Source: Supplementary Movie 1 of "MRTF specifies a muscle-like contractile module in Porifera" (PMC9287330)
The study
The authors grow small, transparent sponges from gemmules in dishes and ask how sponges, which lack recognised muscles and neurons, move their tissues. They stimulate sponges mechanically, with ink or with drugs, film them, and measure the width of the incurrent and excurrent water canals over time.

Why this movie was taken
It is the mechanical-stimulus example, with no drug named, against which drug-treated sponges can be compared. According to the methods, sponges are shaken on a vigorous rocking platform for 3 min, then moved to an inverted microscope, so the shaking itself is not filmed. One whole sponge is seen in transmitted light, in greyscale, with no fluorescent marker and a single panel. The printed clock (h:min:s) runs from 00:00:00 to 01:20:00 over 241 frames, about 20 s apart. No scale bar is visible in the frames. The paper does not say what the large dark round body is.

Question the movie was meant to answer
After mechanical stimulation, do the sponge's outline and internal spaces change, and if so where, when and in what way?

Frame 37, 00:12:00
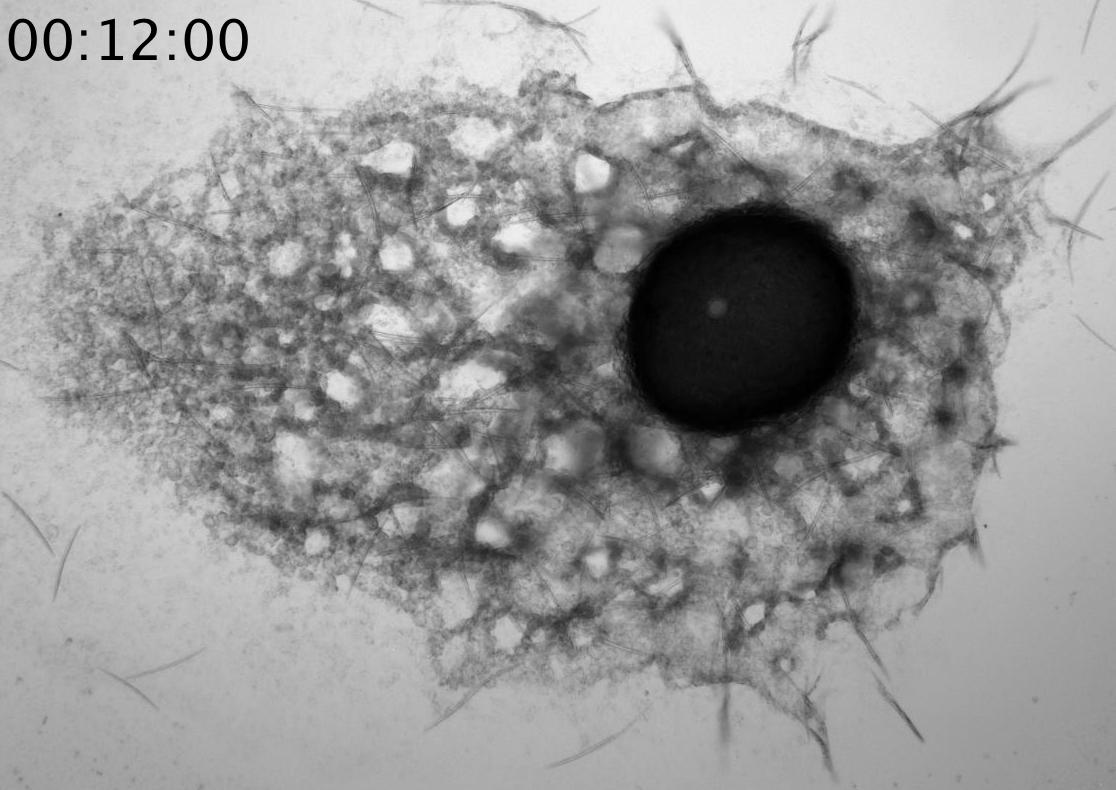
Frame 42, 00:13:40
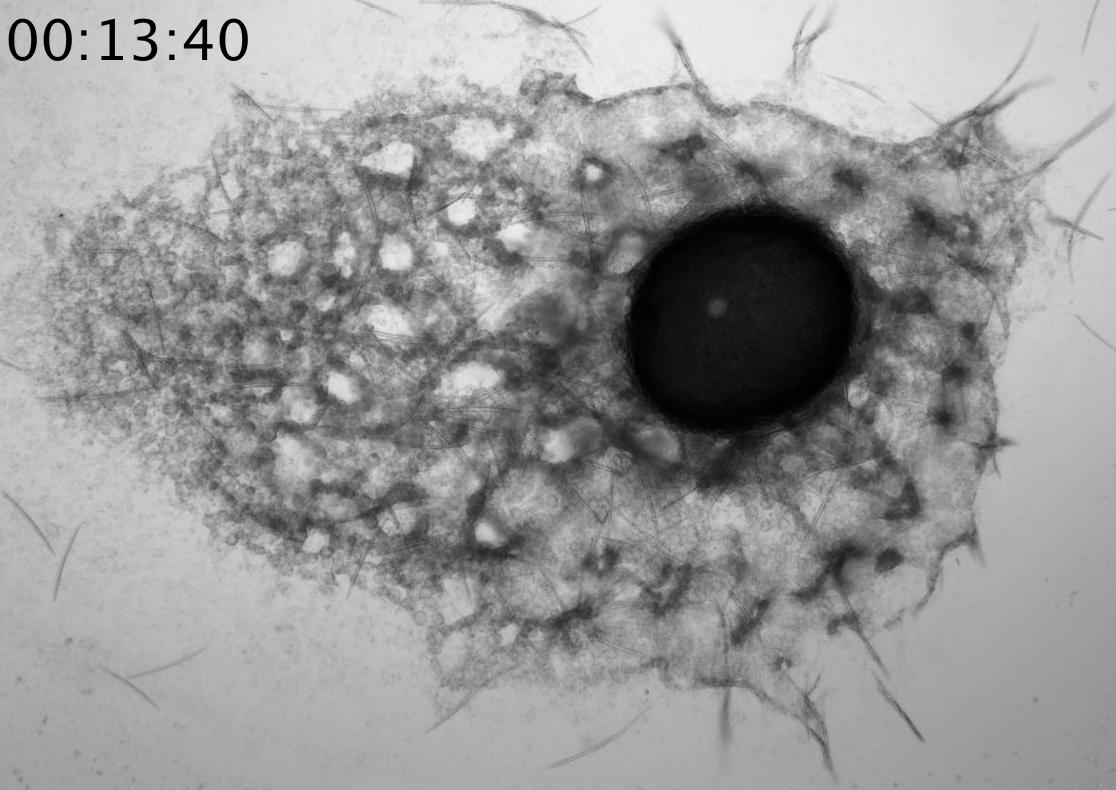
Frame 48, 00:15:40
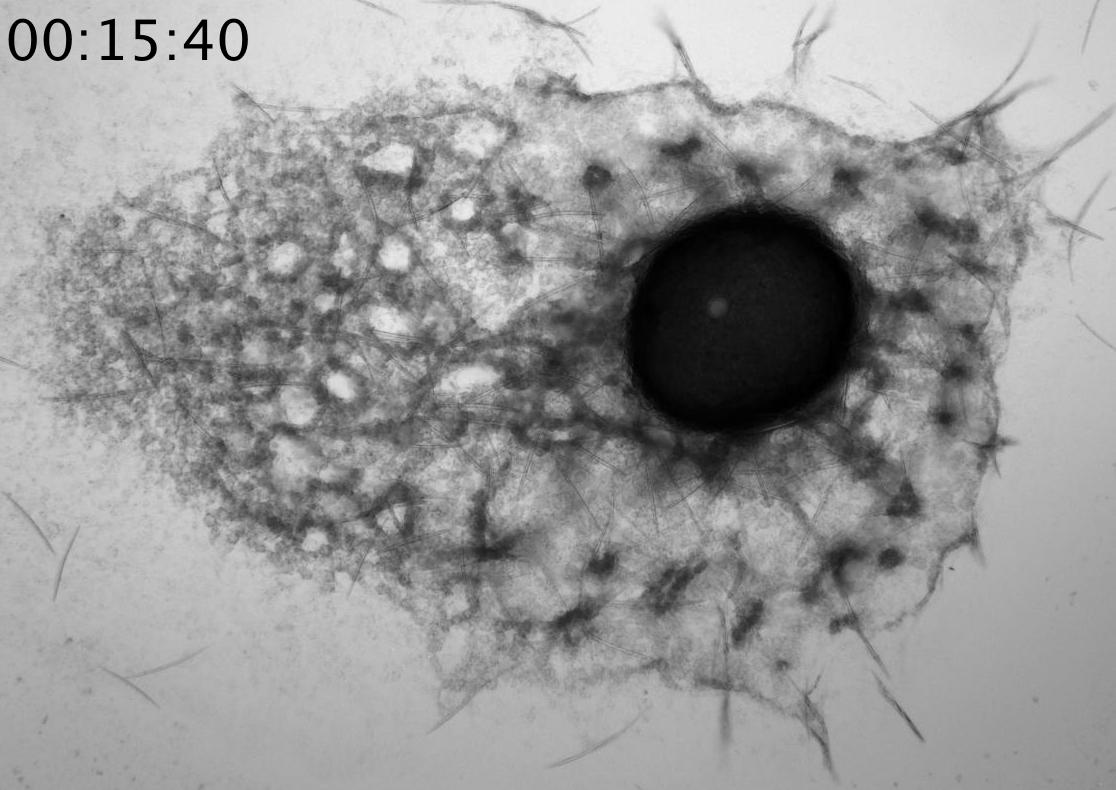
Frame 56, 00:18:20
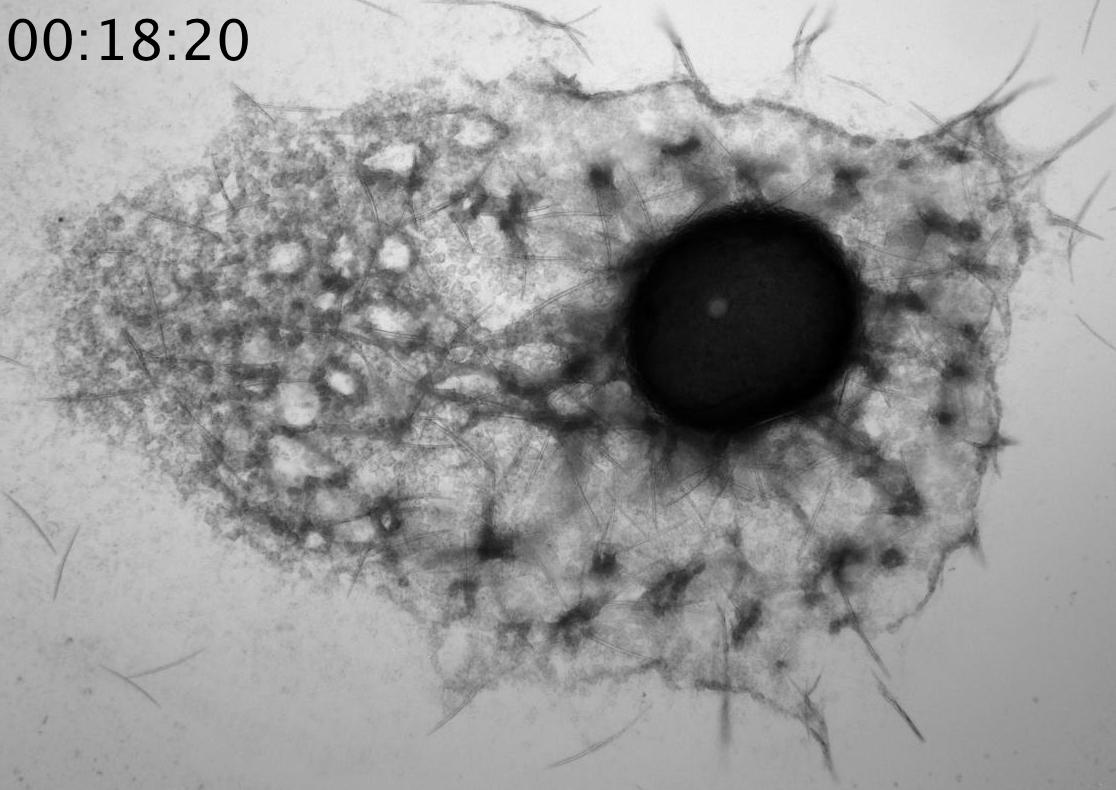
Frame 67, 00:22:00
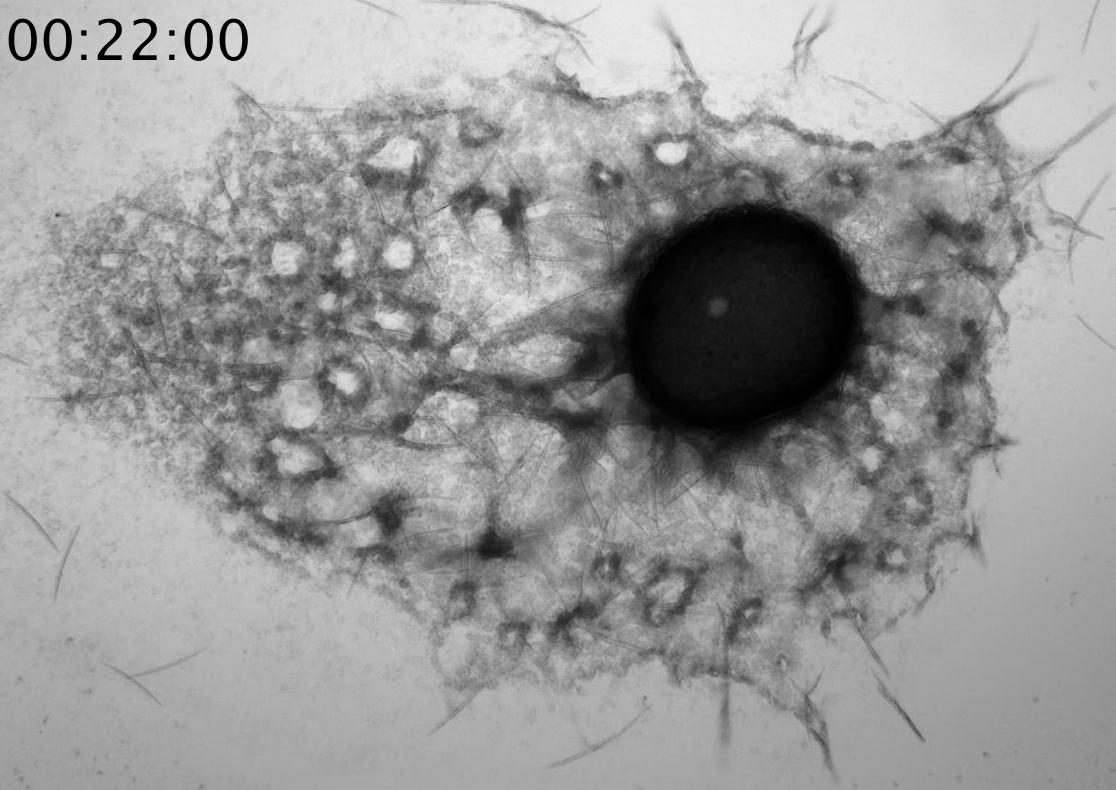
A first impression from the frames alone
Canals recruited late in a wave stay shut for less time, so release seems to overtake closure. Seen: in the first cycle a lumen above the sphere is shut from about 11:20 to 21:20 (about 10 min), the upper mid-body lumen from about 17:20 to just after 23:20 (about 6 min), and the lower far-half cluster from about 24:40 to 28:00 (3-4 min). In the second cycle the thick-walled lumen nearest mid-body is among the last to close (about 01:09) yet shows a pale centre by 01:11, while knots shut earlier nearer the tip hold until 01:14-01:17. Inference: a fixed contraction timer in each canal would give equal closed times everywhere. Shortening dwell suggests that release is set by something shared, such as falling pressure when inflated spaces empty, or a faster-spreading relaxing signal. Weaker tension at the end of the wave would also explain it. This separates two control modes and is not addressed by the background.

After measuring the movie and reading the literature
Late-closing sponge canals stay shut less long
In one shaken sponge filmed through two contraction waves, canals that shut late in a wave mostly stayed shut for less time than canals that shut early, so they do not all run one equal timer; what ends the closure is not known.

Not testable here: a second shaken sponge, the same canals in both waves, and any measure of pressure, flow or signalling. The claim is therefore about timing in one shaken sponge, with one drug-treated sponge as a weaker repeat.

When Ephydatia contracts, incurrent canals squeeze shut while excurrent spaces swell, then the incurrent canals reopen. The first reader thought late-closing canals stay shut for less time. They do. In the first wave, 11 of the last 12 lumen points to shut were shut for less time than every one of the first 24 (49 points). Reopening rises 0.50 min per minute of later closing (CI 0.41-0.61), where equal timers give 1. Kymographs show narrowing hourglasses, and whole-body texture gives 0.40 (306 tiles).

In the second wave, 12 hand-picked knots show no dependence of release on closing (-0.07 +/- 0.16). All 6 later closers were shut under 10 minutes; 5 of 6 earlier ones over 11. One knot shut last and opened first. Tip-side knots held longest, which argues against a fixed gradient of durations, but mostly different canals were involved.

Several results point the other way. Lumen-outline areas put two of the late lumens, (559,449) and (309,471), at about 14 minutes shut, against 3.2 and 6.7 in a check. The relation to position vanishes at the loosest setting (p=0.52), so I withdraw any claim about wave speed. Shallow tiles are briefer in wave 1, and wave 2 tiles with shallow ones included give 0.48. First-wave release still follows closing order, so it is not purely global.

Movie 2 (thapsigargin) repeats the pattern in 3 of 4 lumen settings (slopes 0.27-0.86; the exception rho -0.15, p=0.28), with tile slopes near 0.1. Movie 4 closes too synchronously to test. Movies 3 and 5 do not contract.

So equal timers fit poorly, and release looks partly decoupled from local closing. Canal-specific timers remain possible. A second contraction in excurrent walls, falling shared pressure and a decaying signal all fit; the movies cannot choose.

The source paper calls the cycle biphasic and progressive, and its Fig. 3A averages 5-6 canals of this sponge to 60 minutes; Fig. 1B identifies the canals. The nearest paper opened, PMC11883242, reports a wave in shaken sponges and simultaneous drug responses, with no per-canal shut times in the passages read. That dependence on closing order is what is left as new, provisionally, because Elliott and Leys 2007 could not be read.

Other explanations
1. Equal timer in every canal: predicts slope 1. Against: 0.50, -0.07, and Movie 2 lumens 0.27-0.86. About 4%.
2. Late canals close only partly. For: shallow tiles are briefer in wave 1 (rho -0.58). Against: darkest points give 0.47, depth adds nothing in lumens, wave 2 shut time is unrelated to depth (p=0.49). About 8% as the main cause.
3. Canal-specific or position-specific timers. For: fits either wave alone; mostly different canals were shut in the two waves. Against: in wave 2 the tip-side knots held longest, while in wave 1 late, tip-ward canals held shortest. Not excluded. About 15%.
4. Measurement bias (shut time contains closing time, or the shut point is mis-timed). For: two lumens disagree between checks. Against: the test regresses reopening on closing, inverse bound below 1, and tiles agree. About 5%.
5. Second contraction, pressure or signal as the release: not separable here. Blebbistatin held sponges in a phase I-like state without phase II, consistent with a myosin need, but it acts globally.

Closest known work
Nearest opened: PMC11883242 (passages; same species). In shaken sponges excurrent expansion starts at one end near the osculum and moves as a wave, while pharmacological stimulation makes canals respond simultaneously; its model has a weakening expansion signal. Same: a travelling phase I and a shared-signal idea for the switch. Left as new: per-canal shut time falls with closing order, in two waves of one sponge.
PMC9287330 (source, opened): biphasic and progressive, averages only.
PMC1502136 and PMC9473484: abstracts seen in search only; Tethya rhythms, and mucus sneezing.
Elliott and Leys 2007 and Ruperti et al. 2024: cited in PMC11883242, not found in searches and not read. The 2007 paper is the likeliest place for an earlier measurement.

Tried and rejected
Fixed-ROI areas rejected: swelling excurrent space, drift and focus contaminate them and some reopening times diverged. Lumen-outline area kept as noisier support, with two lumens in conflict with a check. Texture tiles failed twice (memory in a check, no output) before a check. Dropped from the first version: 'reopening crosses the body twice as fast' (position relation absent at the loosest setting), the fall 'from 12 to 3 min' (medians are about 10 and 6.6), and (559,449) and (309,471) as examples. Checked and not main causes: drift, repeated frames, lumen size, depth. Not run: regression without the two conflicting lumens, and a same-canal comparison across waves.

